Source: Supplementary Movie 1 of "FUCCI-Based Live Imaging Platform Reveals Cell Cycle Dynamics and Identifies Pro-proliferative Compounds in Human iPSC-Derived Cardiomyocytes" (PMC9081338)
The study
The authors made a human induced pluripotent stem cell line (CRTD5, heterozygous knock-in) carrying a FUCCI cell cycle reporter under the cardiomyocyte-specific TNNT2 promoter, differentiated it into cardiomyocytes, and used it to follow cell cycles and screen compounds.

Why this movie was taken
It is one of three example recordings used to compare cell cycle outcomes in single cardiomyocytes. Cells at about day 30 of differentiation were filmed on Matrigel; no drug treatment is described for these recordings. Single panel: fluorescence over brightfield. Nuclear mCherry-Cdt1 (red) reports G0/G1, mVenus-geminin (green) reports S/G2/M, and both together (yellow) report the G1/S transition. The Methods give one image every 20 min for 72 h; the exact span of this file is not stated, and no clock or scale bar is visible in the first and last frames. The tracked cell is not marked in those frames, and it is not certain that file numbering matches the caption order.

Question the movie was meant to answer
How do the reporter signals and the nucleus of a cardiomyocyte change over time, and what is the outcome of any cell cycle it goes through?

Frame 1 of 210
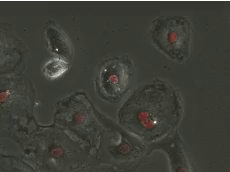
These are human iPSC-derived cardiomyocytes, about a month into differentiation, an age at which most have slowed or stopped cycling. The TNNT2 promoter is active only in cardiomyocytes, so a labelled nucleus identifies the cell type, and regulated proteolysis then tells its cycle phase. From other work, the Cdt1 reporter builds up in G0/G1 and is destroyed once S phase begins, by SCF-Skp2 or CRL4-Cdt2 depending on the version. The geminin reporter persists through S, G2 and early mitosis until APC/C removes it. A cardiomyocte that re-enters the cycle may divide in two, separate its nuclei without cytokinesis and become binucleated, or copy its DNA without nuclear division and become polyploid. The recording can separate these outcomes by following reporter and nucleus together.

At the start, every clearly labelled nucleus carries mCherry-Cdt1 and none shows evident mVenus-geminin, so these cells are in G0 or G1; the reporter cannot tell resting from preparing to replicate. Cdt1 is weaker in the spread, contacting cells than in the large rounded cell, perhaps from differing promoter activity or time in G1. That large cell holds two touching nuclei, or one lobed nucleus, suggesting an earlier cycle without cytokinesis. The two refractile cells nearby lack detectable reporter and may be non-cardiomyocytes or unhealthy cells.

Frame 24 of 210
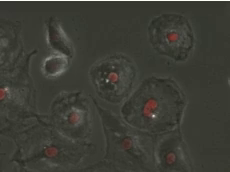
The cardiomyocytes stay in G0/G1 while their cytoplasm remodels. Every labelled nucleus keeps mCherry-Cdt1 and none gains visible mVenus-geminin, so Cdt1 destruction at S-phase entry has not begun. If each frame is one 20 min image, this covers about 7.5 h, a short part of a slow cycle.

The cell in the middle of the group loses its angular, stretched outline and becomes rounder, with a ruffling margin. Probably it is turning over adhesions to Matrigel and its neighbours while actin drives the ruffles. This is not mitotic rounding, because its nucleus stays intact and Cdt1-positive. The vesicle-containing cell above it becomes less refractile and broader, as expected of a cell flattening onto the matrix.

In the large cell the paired lobes turn and lie closer, looking like one bent nucleus, so binucleation remains unproven. The two refractile cells now show faint Cdt1, so they are probably weakly expressing cardiomyocytes, contrary to my earlier suggestion.

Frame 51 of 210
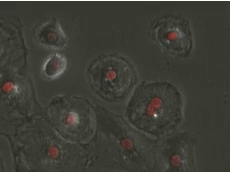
The cardiomyocytes remain in G0/G1 while continuing to reshape, and several are still building up reporter. After roughly 17 h (at 20 min per frame) no mVenus-geminin has appeared, so none has visibly entered S phase. Over this stretch mCherry-Cdt1 rises by about half in the cardiomyocyte lying between the middle and binucleate cells and nearly doubles in the weakly labelled pair, yet it stays level in the binucleate cell. Because it differs from cell to cell, this is not a change in illumination; probably TNNT2-driven synthesis continues while no S-phase ligase destroys Cdt1.

The middle cell briefly pulls in its margin, then re-spreads into a smooth disc with a thin peripheral lamella and a thicker, brighter zone around the nucleus, probably by actomyosin retraction and renewed adhesion. The weakly labelled pair loses contact as the elongated cell withdraws its tail and becomes compact. Its Cdt1-positive nucleus is now clearer, strengthening its identity as a cardiomyocyte.

In the large cell, the two lobes now look like rounded nuclei pressed together, reviving binucleation over the single bent nucleus I favoured last time. Both stay Cdt1-positive, so this is probably repositioning of nuclei from an earlier cycle.

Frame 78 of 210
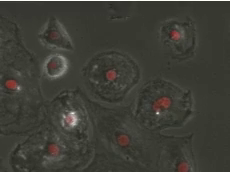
The cardiomyocytes are still in G0/G1 after about 26 h (at 20 min per frame): all labelled nuclei keep mCherry-Cdt1, with no visible mVenus-geminin. The middle cell gives up the flat lamella it had just spread. It pulls into a narrower shape early on, then bright granular material steadily gathers around its nucleus. Contraction probably thickens the cell and crowds organelles or vesicles there; stress is possible, but its nucleus remains intact. That bright cytoplasm makes Cdt1 look paler, so I do not read it as degradation.

The cardiomyocyte below draws back from its neighbour on one side, while its margin curves around the middle cell on the other, probably partly beneath it. The elongated weakly labelled cell spreads into a triangle, but its partner stays rounded.

An unlabelled, tapered cell migrates past the group. It is probably a non-cardiomyocyte, since TNNT2-driven reporter is absent, and it moves far faster than the cardiomyocytes.

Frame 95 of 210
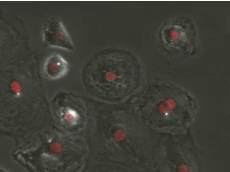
The cardiomyocytes remain in G0/G1 at about 31 h (at 20 min per frame): every labelled nucleus keeps mCherry-Cdt1, with no visible mVenus-geminin, so none has visibly entered S phase.

The large cell is now more convincingly binucleate. Its paired lobes become two round, Cdt1-positive nuclei with a clear notch between them. No S/G2/M signal preceded this, so pre-existing nuclei probably shifted apart or turned into view rather than divided.

The middle cell contracts further into a compact oval, and the bright material that surrounded its nucleus gathers into a cap on one side. Organelles or vesicles may be collecting there, but stress cannot be excluded; the nucleus stays in place and Cdt1-positive. The cardiomyocyte below withdraws the margin that had wrapped around it.

In the broad cell beside them, the oval nucleus turns and its adjacent granule swings round with it. The two are probably coupled through the cytoskeleton, with motors or contractile forces turning them together.

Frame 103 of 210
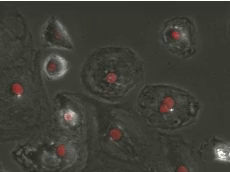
The cardiomyocytes stay in G0/G1 at about 34 h (at 20 min per frame): all labelled nuclei keep mCherry-Cdt1, with no visible mVenus-geminin, while the cells keep remodelling.

The binucleate cell pulls in the lamella overlapping its lower neighbour, then becomes a smoother oval with one pointed end. Probably adhesions release while actomyosin tension reshapes the cortex. Its nuclei turn together and the adjacent granule moves around in the same direction, again suggesting cytoskeletal coupling. They stay pressed together, so this is not nuclear separation.

In the middle cell the bright cap fades and spreads back around the nucleus, which argues against steadily worsening stress. A broad margin reappears beside it, continuous with the cell below; whether one cell spreads or they overlap is unclear. The lower cell's nucleus shifts toward that margin and turns, perhaps pulled by the same remodelling.

A granular, refractile cell enters late without detectable reporter, so its identity and health remain uncertain.

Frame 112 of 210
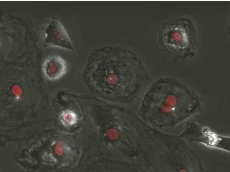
The vesicle-containing cardiomyocyte begins to lose mCherry-Cdt1, the first sign that its G1 state is changing. From about 35 h its nuclear Cdt1 falls steadily, by roughly a quarter at 37 h (at 20 min per frame). The binucleate, middle and isolated cells change little, so focus or bleaching of the whole field does not explain it. No mVenus-geminin is visible yet; probably a ubiquitin ligase is starting to destroy Cdt1 as the cell nears S phase. All other labelled nuclei remain in G0/G1.

The unlabelled refractile cell proves motile, so it is probably alive and a non-cardiomyocyte. It repeatedly sends a thin process with a fan-shaped tip to the edge of the binucleate cell and pulls it back, then brings its granular body forward. This resembles fibroblast-like migration, in which actin-driven protrusions probe the matrix before the body follows.

The binucleate cell becomes angular with straighter edges, probably as tension builds between new anchor points; its nuclei stay pressed together. The neighbour to its lower left spreads a long margin up to the middle cell as its nucleus shifts the same way.

The middle cell and the cell below it withdraw from the margin they seemed to share, and bright material tightens into a ring around the middle cell's intact nucleus.

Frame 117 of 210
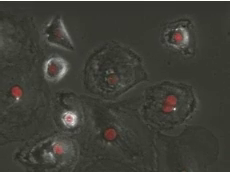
The vesicle-containing cardiomyocyte crosses toward S phase. Its mCherry-Cdt1 halves again within about 1.7 h, to well under half its earlier level by about 39 h (at 20 min per frame), and the nucleus turns from a pure Cdt1 signal to a mixed tone. That mixture is the first hint of mVenus-geminin, as expected when Cdt1 is being destroyed while APC/C-Cdh1 activity falls at the G1/S transition. The geminin part is weak, but Cdt1 loss is clear, because the other labelled nuclei keep theirs. The cell also pulls one side into a point toward the binucleate cell, then blunts it.

The unlabelled migrating cell draws its granular body away while a thin process still touches the binucleate cell, then leaves within about 20 min. This fits contact inhibition of locomotion, though spontaneous reversal is possible. The binucleate cell briefly keeps a pointed corner on that side, then rounds it into a ruffling margin, probably as local adhesions and tension relax. Its nuclei stay pressed together. Below it, a smooth, thin lamella advances steadily over the vacated matrix, probably from the cardiomyocyte whose nucleus lies at the edge of view. The middle cell stays contracted.

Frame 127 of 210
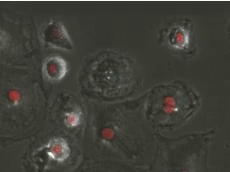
The vesicle-containing cardiomyocyte completes the G1/S transition and enters S phase, the first cell here to do so. Its nucleus holds the mixed Cdt1 and geminin signal for the first hour or two, then mCherry-Cdt1 is gone by about 41 h (at 20 min per frame), leaving faint mVenus-geminin in the same nucleus. Defocus alone would not exchange one reporter for the other. From start to finish Cdt1 took about 5 to 6 h to disappear. Probably a ubiquitin ligase is destroying it, which in cells generally helps prevent DNA being licensed to replicate twice, while falling APC/C-Cdh1 activity lets geminin build up. The cell stays spread and its pointed corner smooths away.

The other clearly labelled nuclei keep Cdt1, including the binucleate pair, so entry is cell-autonomous rather than a shared response. The vacuolated cell at the lower left withdraws its tail and gathers bright cytoplasm around its nucleus, probably by contraction. Below the binucleate cell, the advancing lamella retracts into concave edges between remaining anchor points.

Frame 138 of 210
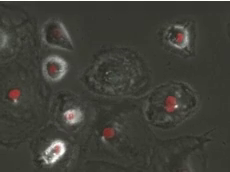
The vesicle-containing cardiomyocyte stays in S/G2/M, now about 46 h in (at 20 min per frame). Its mCherry-Cdt1 does not return and its nuclear mVenus-geminin remains faint, which supports S-phase entry over a focus artefact. Geminin probably accumulates slowly because TNNT2-driven synthesis must build it up after APC/C-Cdh1 activity falls. The cell stays flat and draws one side back into a point, so there is no mitotic rounding yet; DNA replication probably continues, though the reporter cannot separate S from G2.

The vacuolated cell at the lower left contracts much further. Its trailing, vacuole-rich cytoplasm is pulled in gradually, then the body condenses into a bright, narrow oblong within the last hour or so. Strong contraction, detachment or early death could each explain this; its Cdt1-positive nucleus is still in one piece. The middle cell also keeps dense cytoplasm around its nucleus but retains a thin surrounding lamella, so it is still attached. The binucleate cell rounds off its pointed corner, and both its nuclei stay in G0/G1.

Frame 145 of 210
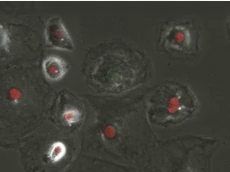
The vesicle-containing cardiomyocyte is progressing through S/G2/M at about 48 h (at 20 min per frame). Its nuclear mVenus-geminin becomes easier to see while mCherry-Cdt1 stays absent, consistent with geminin building up while APC/C-Cdh1 is off. The cell softens its pointed corners into a broad disc but remains flat and well spread. It is therefore probably still replicating DNA or in G2, with no sign of mitosis.

The vacuolated cell draws in most of its tail, leaving a short vesicle-rich remnant beside a smooth, strongly refractile oval. Its compact Cdt1-positive nucleus stays whole and the cell does not bleb or fragment, which favours contraction with partial attachment over overt apoptosis, though early death remains possible.

Dense cytoplasm around the middle cell's nucleus partly clears as its thin lamella reshapes, again suggesting reversible contraction. The isolated cell beyond the binucleate one also flattens and spreads, probably by renewed adhesion. Both keep Cdt1, as does the binucleate pair, whose nuclei only turn slightly.

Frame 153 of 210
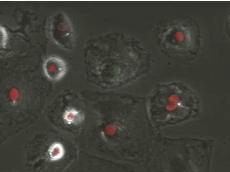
The vesicle-containing cardiomyocyte remains in S/G2/M at about 51 h (at 20 min per frame), roughly 10 h after Cdt1 disappeared. Its nuclear mVenus-geminin reaches its strongest level here, at about 49 h, as a compact spot with no Cdt1. Even so it stays weak: cardiomyocytes in the paper's two companion recordings reach more than twice this level before mitosis. A dark, rounded area, perhaps a vacuole or displaced organelles, emerges beside the nucleus. The cell stays flat with a ruffling margin and geminin remains confined to the nucleus, so its envelope is probably intact; the cell is finishing replication or in G2, and mitotic rounding has not begun.

In the binucleate cell the nuclei slide into a staggered pair with a deeper notch, both still Cdt1-positive, which strengthens the case for two separate nuclei repositioning in G0/G1.

The triangular, weakly labelled cell loses its refractile edges and corners and flattens into an oval, probably by re-spreading, while its partner stays rounded. Granular material tightens again around the middle cell's nucleus. The vacuolated cell's body becomes rounder, and the vesicle-rich process still extending from it favours contraction with partial attachment.

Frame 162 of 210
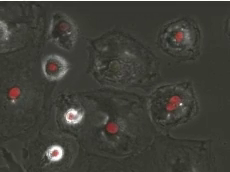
The vesicle-containing cardiomyocyte may be leaving S/G2/M without dividing. From about 52 h (at 20 min per frame) its nucleus, until then positive only for mVenus-geminin, takes on a muted, mixed tone, because weak mCherry-Cdt1 is coming back while geminin is still present. By 54 h geminin has not yet clearly gone. The nucleus stays single and round, and the cell stays flat, drawing one side into a point. This overlap differs from the two companion recordings, where geminin vanishes as the cell rounds up and Cdt1 returns only hours later in two nuclei. Probably the ligase that destroyed Cdt1 is shutting off without mitosis; if APC/C-Cdh1 then clears geminin, one nucleus would be left with extra DNA, by endoreplication. With a Cdt1 probe sensitive to CUL4-Ddb1, the same mixture could instead mark G2 (PMC10958192). A clear return of mCherry-Cdt1 without geminin in one undivided nucleus would be the test.

The other labelled nuclei remain in G0/G1. The binucleate pair presses together, then shows its notch again, as repositioning nuclei would. The middle cell's dense cytoplasm curls into a crescent around its nucleus. In the cardiomyocyte below, a curved, refractile boundary gradually grows beside the nucleus, probably a membrane fold or vacuole edge.

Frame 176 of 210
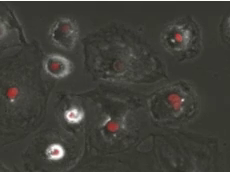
The vesicle-containing cardiomyocyte returns to a G1-like state without dividing, so its cycle most likely ends in endoreplication. Its mVenus-geminin disappears by about 55 h (at 20 min per frame) and mCherry-Cdt1 strengthens slowly in the same single, round nucleus. This meets the test I set last time and makes defocus an unlikely explanation. Probably APC/C-Cdh1 reactivates and clears geminin while TNNT2-driven synthesis rebuilds Cdt1. S/G2 lasted roughly 14 h from Cdt1 loss to geminin loss. The cell stays flat throughout, with no rounding, second nucleus or furrow. A missed mitosis is unlikely: in the companion recordings rounding spans several consecutive images and the nucleus disappears from view. In mouse mammary cells pushed into endoreplication, the same geminin-to-Cdt1 switch without nuclear envelope breakdown accompanied tetraploidy (PMC3277280). This cell would then hold duplicated DNA in one nucleus, although its DNA content is not measured.

The vacuolated cell finally draws in its vesicle-rich process while a thin lamella widens around its dense centre. This active spreading argues against death. The binucleate cell's nuclei turn together, still Cdt1-positive.

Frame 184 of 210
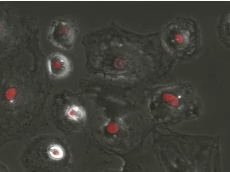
The vesicle-containing cardiomyocyte holds its G1-like state at about 61 h (at 20 min per frame), some 6 h after Cdt1 returned. Its nucleus remains single and round, mCherry-Cdt1 is steady or slightly stronger, and mVenus-geminin stays undetectable. This supports exit from the cycle without nuclear division, so endoreplication remains the best reading.

The same cell blunts its pointed corner, then pushes a thin lamella toward the isolated cardiomyocyte until their margins meet or overlap. Probably actin-driven spreading resumes the search for neighbours; whether they form a stable junction cannot be seen.

The vacuolated cell withdraws its lamella from the neighbouring margins into a smaller, separate disc, but its centre stays dense, so it is still attached and partly contracted. Bright cytoplasm around the middle cell's nucleus loosens to one side, again suggesting reversible crowding. In the binucleate cell the Cdt1-positive nuclei turn further and their notch becomes shallower, as expected of two nuclei repositioning together.

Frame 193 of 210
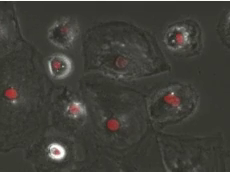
The vesicle-containing cardiomyocyte remains in its G1-like state at about 64 h (at 20 min per frame), roughly 9 h after Cdt1 returned. Its single round nucleus keeps mCherry-Cdt1 with no visible mVenus-geminin, so a delayed nuclear division looks increasingly unlikely. The cell gives up the contact it had just made: within about an hour its lamella withdraws from the isolated cardiomyocyte, leaving one sharp corner beside a smooth, arched margin. No durable junction had probably formed, and the arch suggests cortical tension between remaining anchors.

The bright cytoplasm around the middle cell's nucleus gradually thins, and its Cdt1 signal becomes clearer. This supports my view that overlying material, not degradation, made the reporter look pale. In the cell below, the dark area and refractile folds beside the nucleus fade, probably because the cell flattens. The binucleate cell smooths into an oval while its paired nuclei stay Cdt1-positive.

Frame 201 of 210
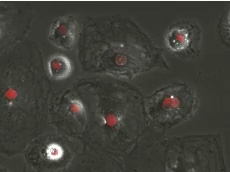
The vesicle-containing cardiomyocyte stays in its G1-like state at about 67 h (at 20 min per frame), now some 12 h after Cdt1 returned. Its Cdt1 climbs further, its round nucleus is still single and there is no visible mVenus-geminin, so this interval adds support for endoreplication. Its arched margin becomes flatter and more angular while the sharp corner narrows, probably as tension shifts between adhesions.

Below it, the cardiomyocyte beside the middle cell spreads a smooth, curved margin up and over the middle cell's upper side, and its nucleus shifts slowly in that direction. Bright granules then appear on both sides of this nucleus, probably as organelles or folds gather there. The middle cell's bright cytoplasm is swept from a ring into a tapered crescent, perhaps by its own contraction or by pressure from this neighbour.

The vacuolated cell keeps a broad lamella spread around its dense centre and goes on reshaping it, again arguing against death. The binucleate cell's two nuclei turn side by side with a clear notch, still Cdt1-positive.

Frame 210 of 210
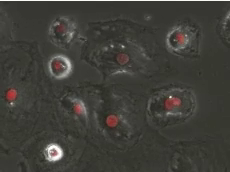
The vesicle-containing cardiomyocyte ends the recording in a G1-like state, about 70 h in (at 20 min per frame) and some 15 h after Cdt1 returned. Its single round nucleus has regained a little over half of its earlier mCherry-Cdt1 level, with no visible mVenus-geminin. The one cycle followed here therefore most likely ended in endoreplication: one undivided cell, one nucleus, probably with extra DNA, though DNA content was not measured. The cell also loses its sharp corner, and a refractile fold forms below its nucleus, probably as adhesions release.

In the cardiomyocyte beside the middle cell, the bright granules around the nucleus disperse and the nucleus looks more textured, without clearly enlarging. Its upper margin thins and extends toward the vesicle-containing cell. The binucleate cell's nuclei overlap, then show their notch again, still Cdt1-positive.

The isolated cell spreads an angular lamella and remains in G0/G1. Its nucleus takes on a slight mixed tone in the last images, but its Cdt1 level does not fall and bright granules overlie it, so this is probably not G1/S.

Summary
In these iPSC-derived cardiomyocytes, TNNT2-driven synthesis supplies both reporters and timed proteolysis sets their balance: Cdt1 is lost at S-phase entry, and geminin is removed when APC/C becomes active. Times assume 20 min per frame. All labelled nuclei but one kept mCherry-Cdt1 to the end, so these cells stayed in G0/G1, as expected for month-old cardiomyocytes. In several of them Cdt1 rose severalfold, so resting cells went on accumulating reporter.

One cell, the vesicle-containing one, cycled. Its Cdt1 began to fall near 35 h, was down by half at about 38 h, passed through a mixed G1/S signal and was gone by about 41 h. Weak mVenus-geminin peaked near 49 h. Cdt1 began to return near 52 h while geminin was still present, geminin was gone by about 55 h, and Cdt1 strengthened to the end in one round nucleus. The cell stayed flat, with no visible rounding or furrow.

Meanwhile the resting cells repeatedly spread, contracted and shifted margins, probably through actomyosin and adhesion turnover. A binucleate cell turned its paired nuclei without visible S/G2/M signal, and a strongly condensed cell later spread again, which argues against death.

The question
The movie answers this partly but well. One cardiomyocyte went from Cdt1-positive (frame 95) through falling Cdt1 (from about frame 106), a mixed signal (frames 116–122) and geminin alone (frames 123–156) to a second mixture (frames 157–164), then Cdt1 alone in a single nucleus (frame 176, clearer at 210). No division, second nucleus or mitotic rounding was seen, so the outcome is most likely endoreplication, giving a mononucleated polyploid cell. The paper's two companion recordings show the contrast: their cells round up over several images, lose geminin abruptly and regain Cdt1 hours later in two nuclei, with cytokinesis in one and binucleation in the other. A mitosis missed between images is therefore unlikely here. In other cells, a geminin-to-Cdt1 switch without mitosis accompanied tetraploidy (PMC3277280). The ploidy of this cell is still inferred: geminin was less than half as bright as in the companions, DNA was not measured, and the tracked cell is not marked. Image compression also blurs weak signals, so the reporter switch times are good only to about an hour. The other cells completed no visible cycle.

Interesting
First, the cycled nucleus covers about 15–35% more area after its cycle than before, while three other nuclei stayed within about 10% or shrank, and its Cdt1 is still only a little over half its earlier level. This could reflect extra DNA, with Cdt1 recovering or diluted in a bigger nucleus. I am moderately unsure, since flattening also widens nuclei and a dim nucleus is hard to outline. Confocal nuclear volume plus DNA staining of the same cell after filming would test it.

Second, a bright granule stays beside the nuclei of the binucleate cell and of the broad cell at the group's edge, and moves round as they turn. In the binucleate cell, granule and nuclei both turned by about 80 degrees over the first 20 h. It could be a lysosome, lipid body or centrosome-associated cluster held by the cytoskeleton. The co-movement is fairly certain, the cause is not. Organelle dyes with nocodazole or blebbistatin would help.

Third, dense cytoplasm around nuclei gathers and clears reversibly in the middle cell, and the condensed lower-left cell re-spreads a lamella. This suggests contraction or recoverable stress more than death, with moderate confidence. Calcium imaging, a caspase reporter and myosin inhibition could separate them.

